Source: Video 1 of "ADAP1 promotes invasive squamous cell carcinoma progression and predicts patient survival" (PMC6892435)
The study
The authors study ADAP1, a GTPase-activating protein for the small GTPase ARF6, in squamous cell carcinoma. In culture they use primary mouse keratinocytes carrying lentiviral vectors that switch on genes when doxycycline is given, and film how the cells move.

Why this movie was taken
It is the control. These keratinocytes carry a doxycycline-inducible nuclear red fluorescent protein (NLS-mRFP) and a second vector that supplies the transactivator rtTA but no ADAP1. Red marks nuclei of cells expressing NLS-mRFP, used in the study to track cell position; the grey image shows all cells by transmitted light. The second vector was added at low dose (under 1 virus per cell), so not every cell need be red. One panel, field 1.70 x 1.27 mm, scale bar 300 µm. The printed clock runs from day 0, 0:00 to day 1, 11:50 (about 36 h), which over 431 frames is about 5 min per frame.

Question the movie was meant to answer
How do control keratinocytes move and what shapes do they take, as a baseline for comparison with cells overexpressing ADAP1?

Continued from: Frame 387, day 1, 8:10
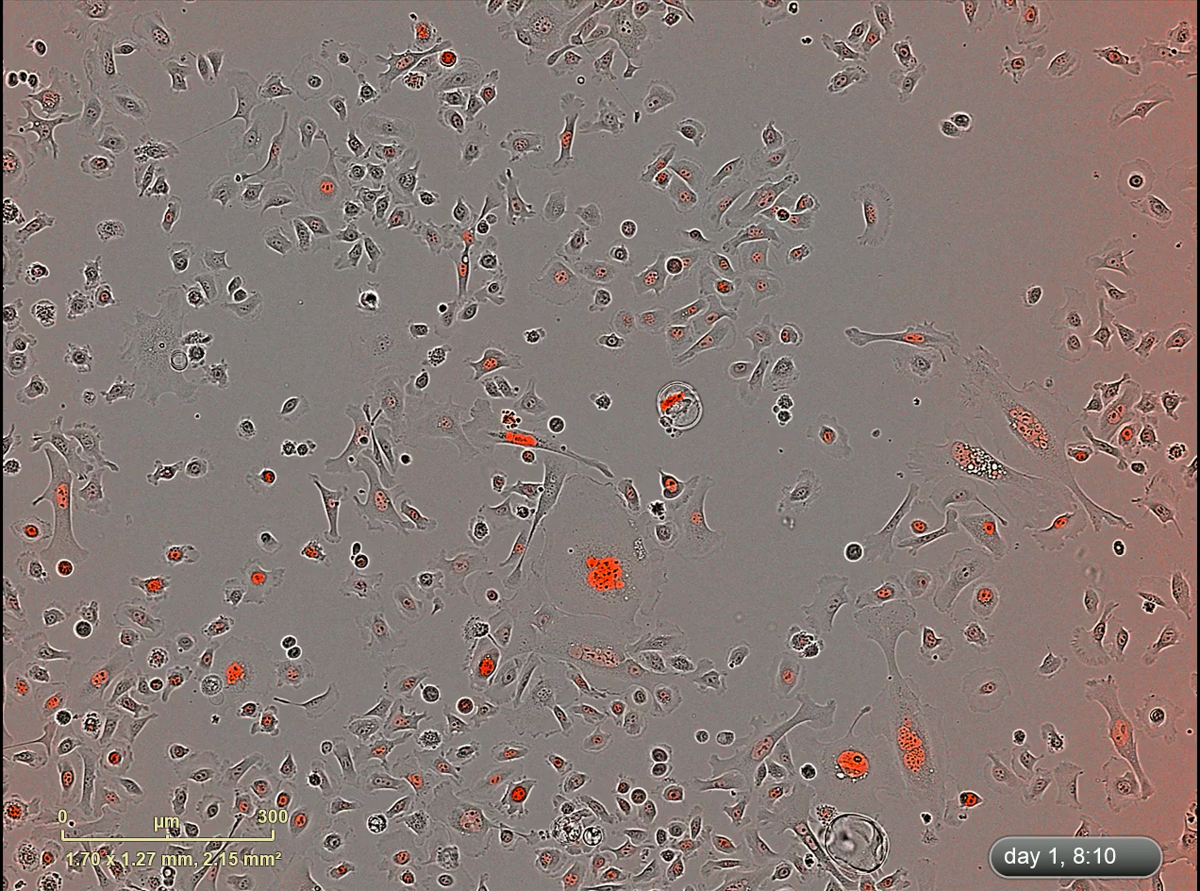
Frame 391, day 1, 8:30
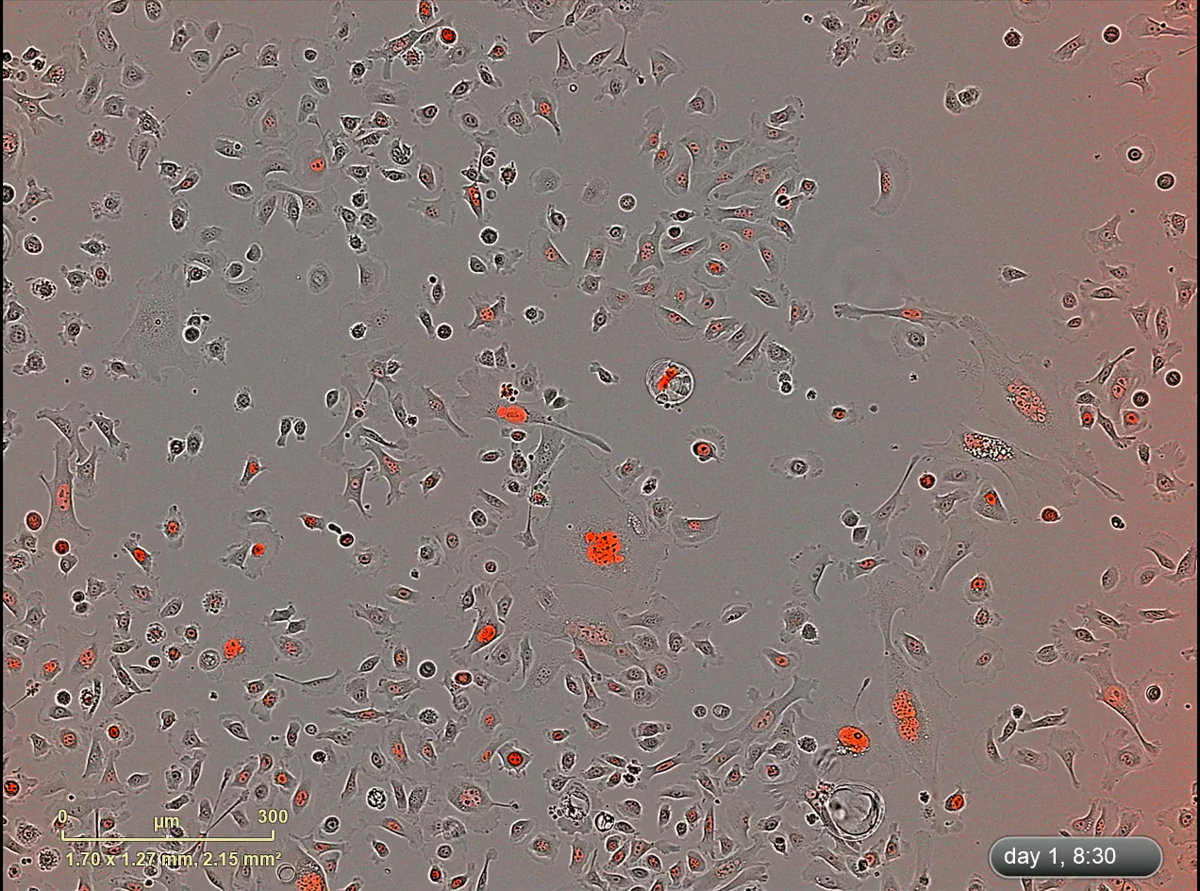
Cytokinesis remains quick in the ordinary-sized keratinocytes. The unlabelled round cell midway between the two giants is single at 8:15, a pair by 8:20 and starting to flatten at 8:30. Another, beside the positive cell above the central giant, splits by 8:25 and is already spreading at 8:30. The lower-right giant contrasts with them: its two NLS-mRFP areas still abut within one flat cell, as expected of a binucleate cell left by regressed cytokinesis.

Rear release is also fast. A positive cell right of the central giant thins its rear to a stalk behind a fan-shaped front, then retracts it between 8:20 and 8:25, shortening from about 135 to 60 µm, probably as adhesions yield to contraction. Its compact positive neighbour crawls about 50 µm away and opens a one-sided lamella, measured against the central giant because the whole field shifted. That giant stays single.

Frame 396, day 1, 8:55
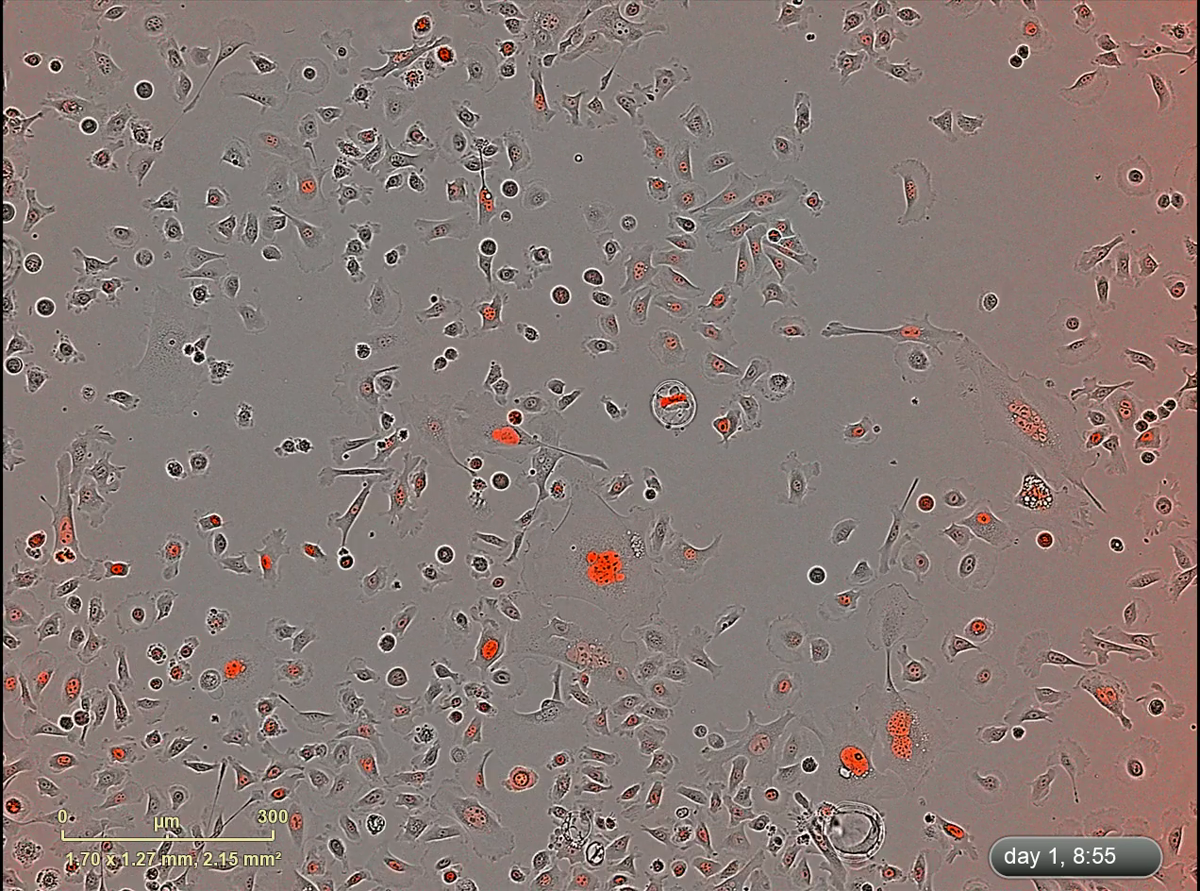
The keratinocytes keep cycling between tension and release. The vacuolated giant on the right was long and flat at 8:30 but shifts its vacuole-filled body about 70 µm toward one end and is a compact mass by 8:50, probably as contraction overcame its adhesions; it has recoiled before, so this need not mean division. A positive cell near the lower right edge also shortens, from about 160 to 95 µm. The positive cell just right of the isolated round body turns from a round cell in a one-sided lamella into a teardrop and crawls roughly 60 µm.

Near the top right, a refractile pair becomes two spread, touching cells, fitting post-mitotic respreading. An unlabelled cell between the two giants does the opposite, rounding by 8:45 and remaining single, so mitotic entry is likely but unproven.

The lower-right giant stays undivided, while the link to its unlabelled fan thins to a stalk. The isolated round body's reporter band turns toward horizontal, again suggesting loose attachment. The central giant stays single.

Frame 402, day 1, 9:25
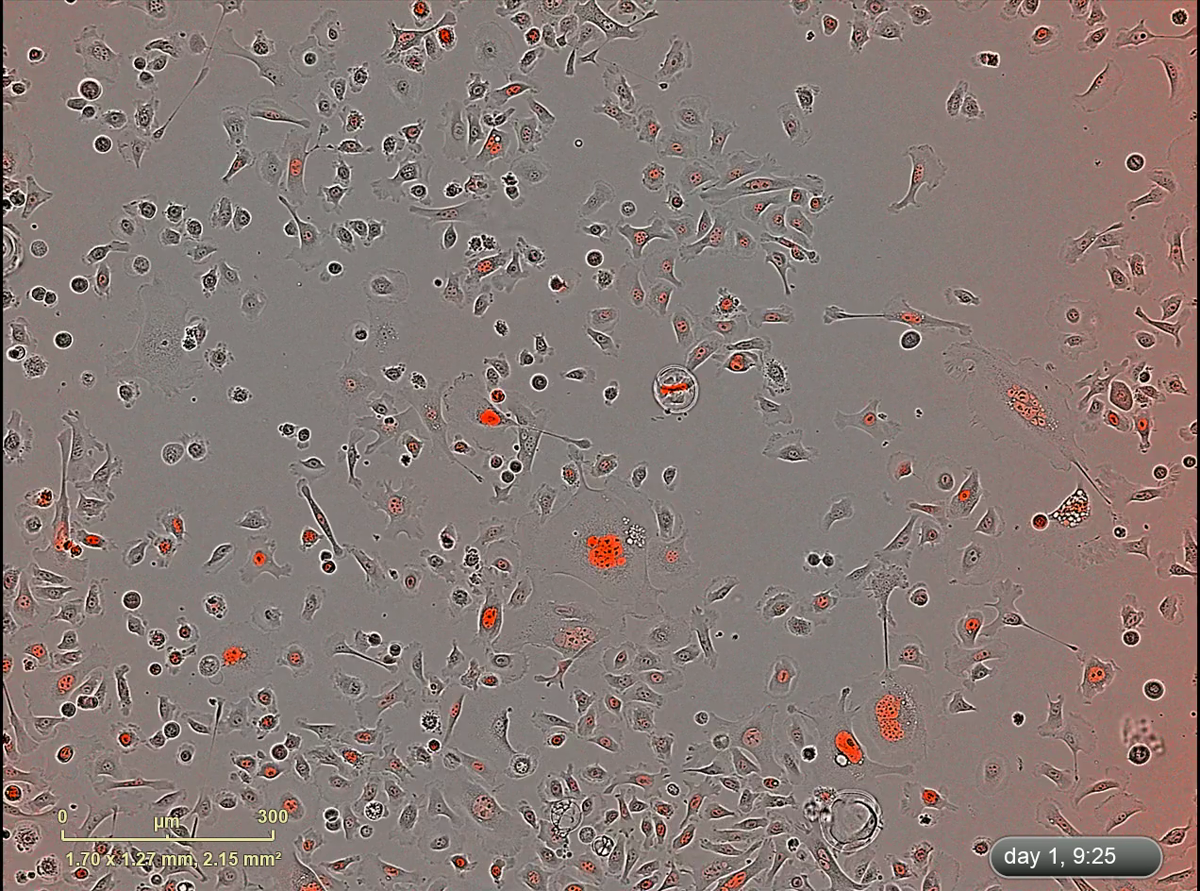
Another ordinary-sized keratinocyte completes division. The unlabelled round cell between the two giants stays single to 9:10, elongates at 9:15 and is a pair by 9:20, so its rounding at 8:45 was mitotic. Cleavage takes only 5-10 min after about half an hour of rounding, whereas the lower-right giant's two abutting reporter lobes remain in one flat cell, further favouring failed cytokinesis.

Below the central giant, an unlabelled cell crawls away behind a crescent-shaped front, drawing its rear into a long thin tail by 9:10. The tail largely disappears between 9:20 and 9:25, probably because its last adhesions yield to contraction. The unlabelled fan beside the lower-right giant behaves differently: its lamella collapses into a ragged body around 9:10, yet its stalk still holds. This independent contraction favours a separate cell trailing a tail over a protrusion of the giant.

The vacuolated giant, still compact and single, shifts about 60 µm, so contraction has not stopped its movement. The central giant remains single and stationary.

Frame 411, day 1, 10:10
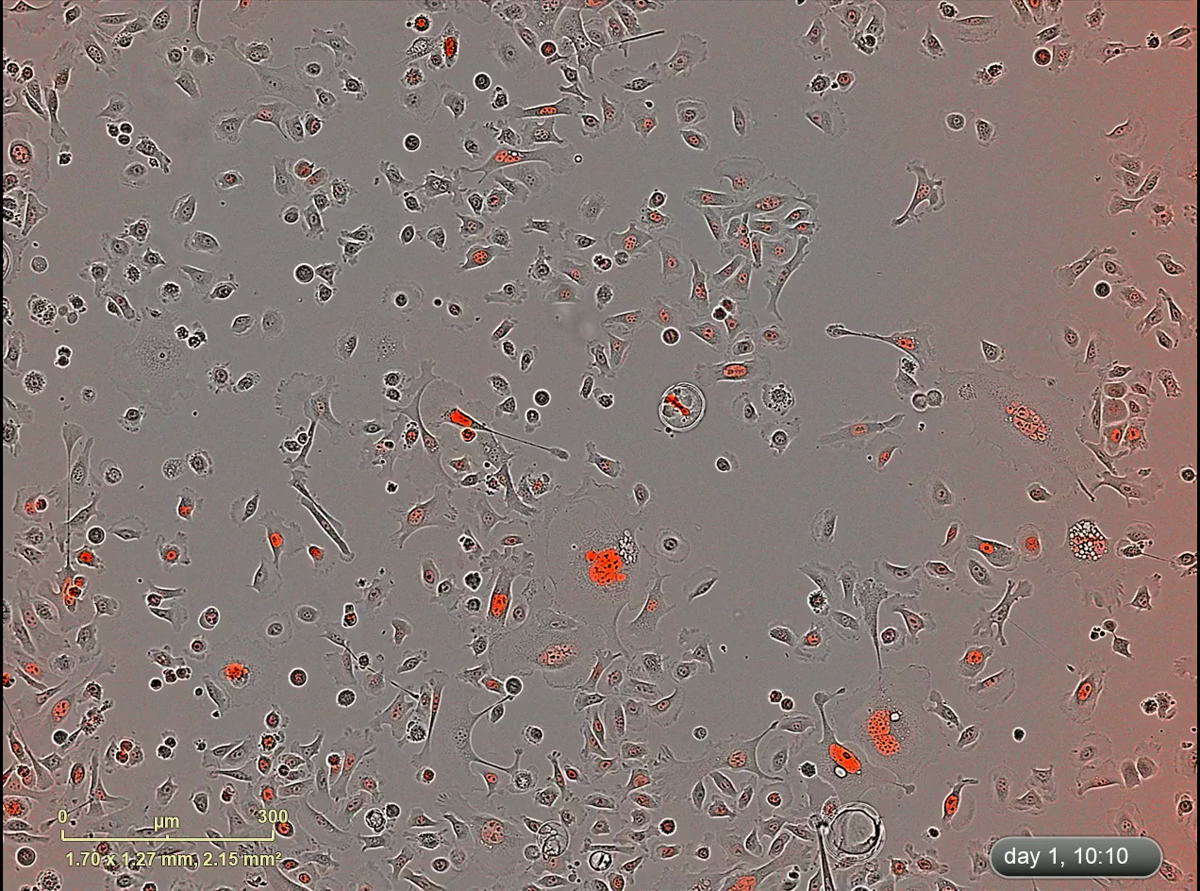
A reporter-positive keratinocyte between the two giants now divides. Still flat at 9:30, it is round by 9:50 and a pair of small, dim, positive bodies at 10:10. The unlabelled daughters born nearby at 9:20 are already irregular and spreading by 9:30, so adhesion returns within minutes of cytokinesis. Both giants stay single.

On the right, the vacuolated giant contracts from a compact triangle into a complete ball by 10:00, probably by losing its remaining adhesions. It may be entering mitosis, but no split is visible and earlier contractions proved reversible.

Migration remains individual. The small positive cell flanking the central giant moves about 60 µm along its margin, narrowing into a tailed wedge. The positive cell above it advances roughly 40 µm with its trailing tail still attached, its nucleus drawn out along the same axis, probably under tension. The positive cell beside the lower-right giant grows a thin process by 9:50 and becomes more spindle-like, while the unlabelled fan's stalk still holds.

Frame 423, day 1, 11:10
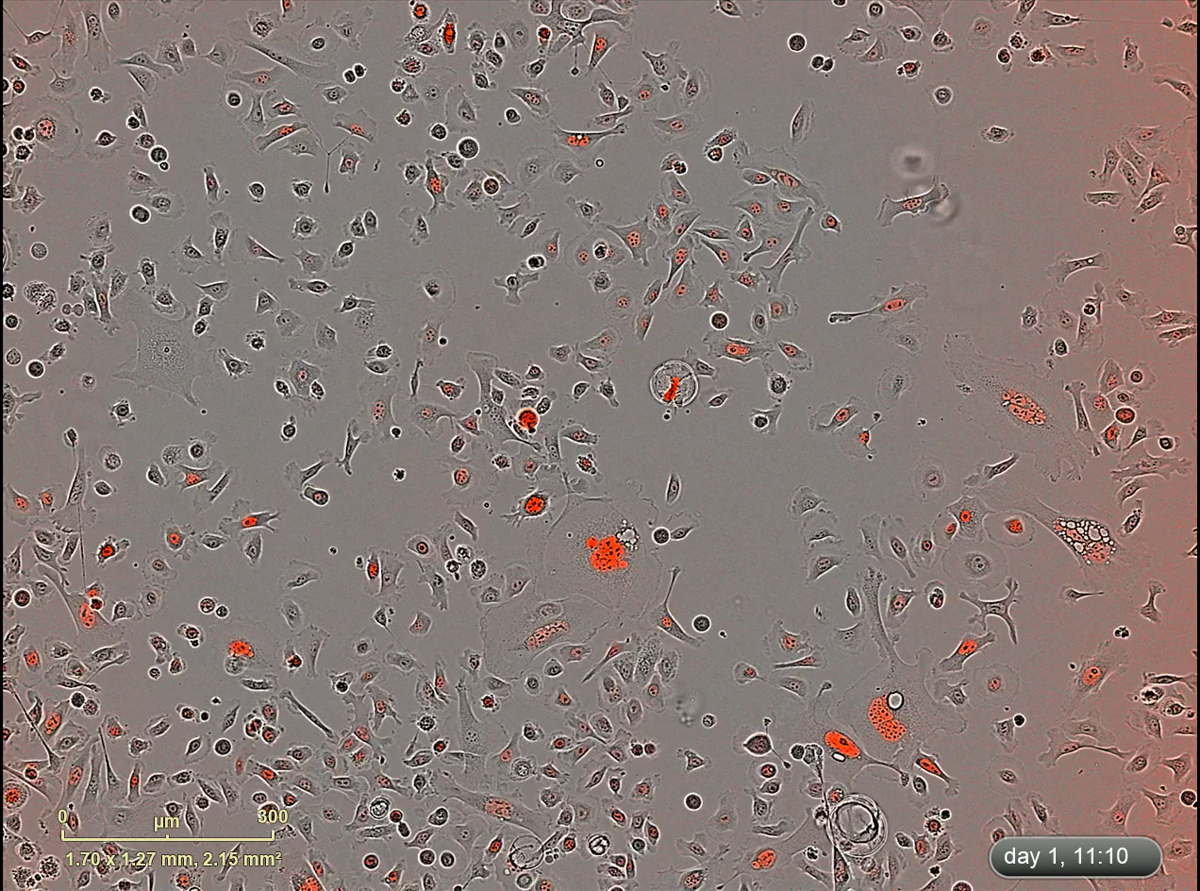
A migrating keratinocyte now rounds up, and its recoil shows how strongly mitosis detaches a cell. The NLS-mRFP-positive cell above the central giant keeps its long tail until 11:00, but its nucleus compacts and rounds from 10:50 to 11:05. Then, between 11:05 and 11:10, its body jumps about 110 µm toward the tail's far end and becomes a ball whose reporter area has doubled, filling the cell. Envelope breakdown at that moment fits mitotic rounding: the leading adhesions were dismantled while the tail's anchor still held, so the "trailing" tail did not predict where the body would go. A weakly positive cell near the lower edge, held by two thin processes until 11:00, probably recoils too.

Other cells make net progress. The bright positive cell left of the central giant crawls about 130 µm along its margin, while the one on its right thins into a spindle by 10:30 and moves away, trailing a tail.

The vacuolated giant, a ball at 10:10, is extended by 10:30 and still single at 11:10, so it detached partially rather than divided. Near the isolated round body, an unlabelled round cell becomes a pair by 11:00, fitting another quick cytokinesis. The central giant stays single.

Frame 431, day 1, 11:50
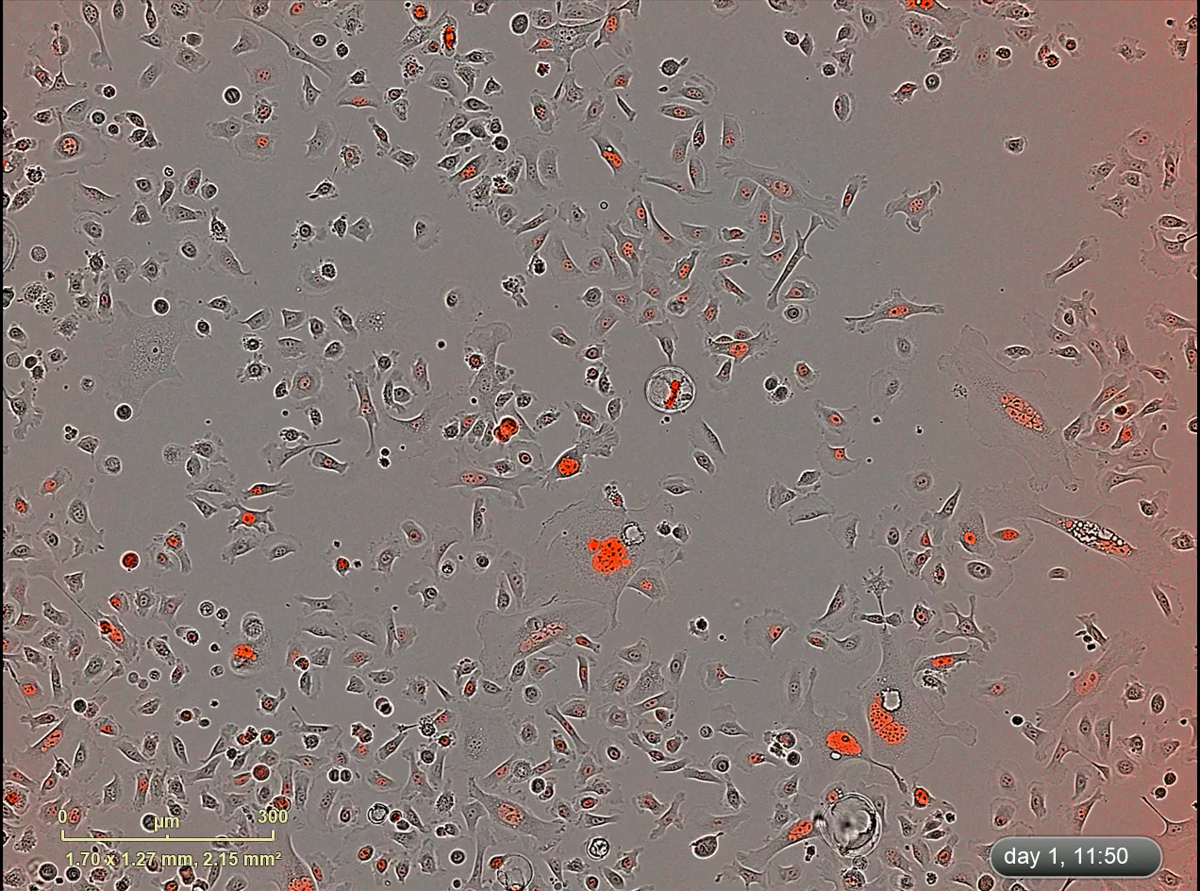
The control keratinocytes finish as they began, crawling individually, dividing and reshaping without forming a sheet. Two unlabelled cells complete quick cytokinesis: the round one touching the central giant is a pair by 11:30, and one right of the isolated round body rounds by 11:25 and is a pair by 11:45. The positive cell that recoiled above the central giant stays a ball filled with NLS-mRFP for 40 min and then elongates at 11:50, as at the onset of cleavage, supporting mitosis as the cause of its recoil. Both giants stay single. The central one's reporter area is now about 2,400 µm², some five times its starting size, so it has kept growing without dividing, and each giant carries a large refractile vacuole beside its nucleus.

Direction remains changeable. The weakly positive tailed cell right of the central giant turns back about 60 µm, spreads along the giant's margin by 11:25 and loses most of its tail by 11:50. The bright positive cell instead leaves the giant behind a one-sided lamella. The unlabelled fan shrinks to a spiky star by 11:30 with its stalk holding, again favouring a separate cell. The vacuolated giant re-stretches into a spindle, confirming reversible contraction.

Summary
Keratinocytes crawl by extending a lamella, gripping the substrate and contracting the rear. Here that cycle ran cell by cell for about 36 h without a cohesive sheet forming. Cells stretched into spindles or tailed shapes, then recoiled, often within 5-10 min (for example 17:20-17:25, 17:45-17:50 and day 1, 8:20-8:25), probably as adhesions yielded to actomyosin tension.

Division interrupted crawling. Cells rounded, NLS-mRFP filled those that carried it as the nuclear envelope opened, and daughters respread within minutes to an hour. Envelope breakdown to cleavage took about 30 min in one labelled cell (16:00-16:30) and about 55 min in a large, probably binucleate one (19:35-20:30). Rounding alone was not proof of mitosis: the cell beside the refractile ring contracted with its reporter still nuclear. The field grew from sparse to crowded with many small cells, consistent with proliferation, though migration into the field may contribute.

Two giant cells failed to divide, one of them twice (central, day 0, 7:00-8:45; lower-right, day 0, 10:55-12:10 and day 1, 3:20-6:45). Other cells fragmented, suggesting death, while some only contracted and respread.

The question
Control keratinocytes move mostly as individuals, intermittently and with frequent changes of direction. Labelled nuclei move a median of about 21-23 µm net in 1 h (middle half about 12-38 µm) and about 40 µm in 3 h; the most active tenth exceed 100 µm in 3 h. The stationary round cell reads about 7 µm per hour, which is the noise. Shapes interconvert: compact, fan-like with one lamella, spindle, long-tailed, round during division, and occasionally giant and flat. Frames at 0:00, 17:15, 21:45, day 1, 8:30 and 11:50 show this range; 4:30 and 21:35-21:45 show travel and recoil.

The movie answers the question clearly for shape and style of movement, and gives a usable speed baseline, limited by short tracks, growing crowding and partial labelling. It cannot by itself show what ADAP1 does. In the matched overexpression movie the same measurement over the first 24 h gives about 50 µm per hour, roughly 2.5 times faster, but that is one field of each.

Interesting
1. Giant cells arise here by failed division, then keep growing. The lower-right giant patched its nucleus after one failed mitosis, then pinched into three lobes, stayed bridged for about 2 h and merged with two nuclei, so cytokinesis regressed. The central giant kept one patchy nucleus that grew about fivefold in area from the start of the movie, closer to slippage; elsewhere slippage gives single, irregular nuclei and cytokinesis failure gives binucleate cells (PMC13672370). Binucleate and polyploid keratinocytes occur in human epidermis during differentiation (PMC3004957). ARF6 forms a complex in vitro with FIP3 and Rab11, which act in abscission (PMC3310825), so counting binucleate cells with and without ADAP1 would be informative. Confidence is high for failed division, moderate for polyploidy. Image a membrane marker with labelled histone, then measure DNA content and differentiation markers.

2. A round cell near the centre stayed unattached-looking for 36 h yet swelled from about 32 to 57 µm and kept a compact, crescent-like reporter. Simple death is less likely. A crescent outer nucleus is typical of one cell engulfed in another (PMC10907354), but a swelling vacuole fits as well. Confidence is low. A membrane label and a viability dye would decide.

3. Division may set the first migration direction. At 0:10 on day 1, sister cells flattened as mirror-image crescents facing apart. This is one clear example, so confidence is low. Compare spindle axes with daughter headings across many divisions, including in ARF6-depleted cells, because ARF6 helps recycle membrane and integrins in other cells.

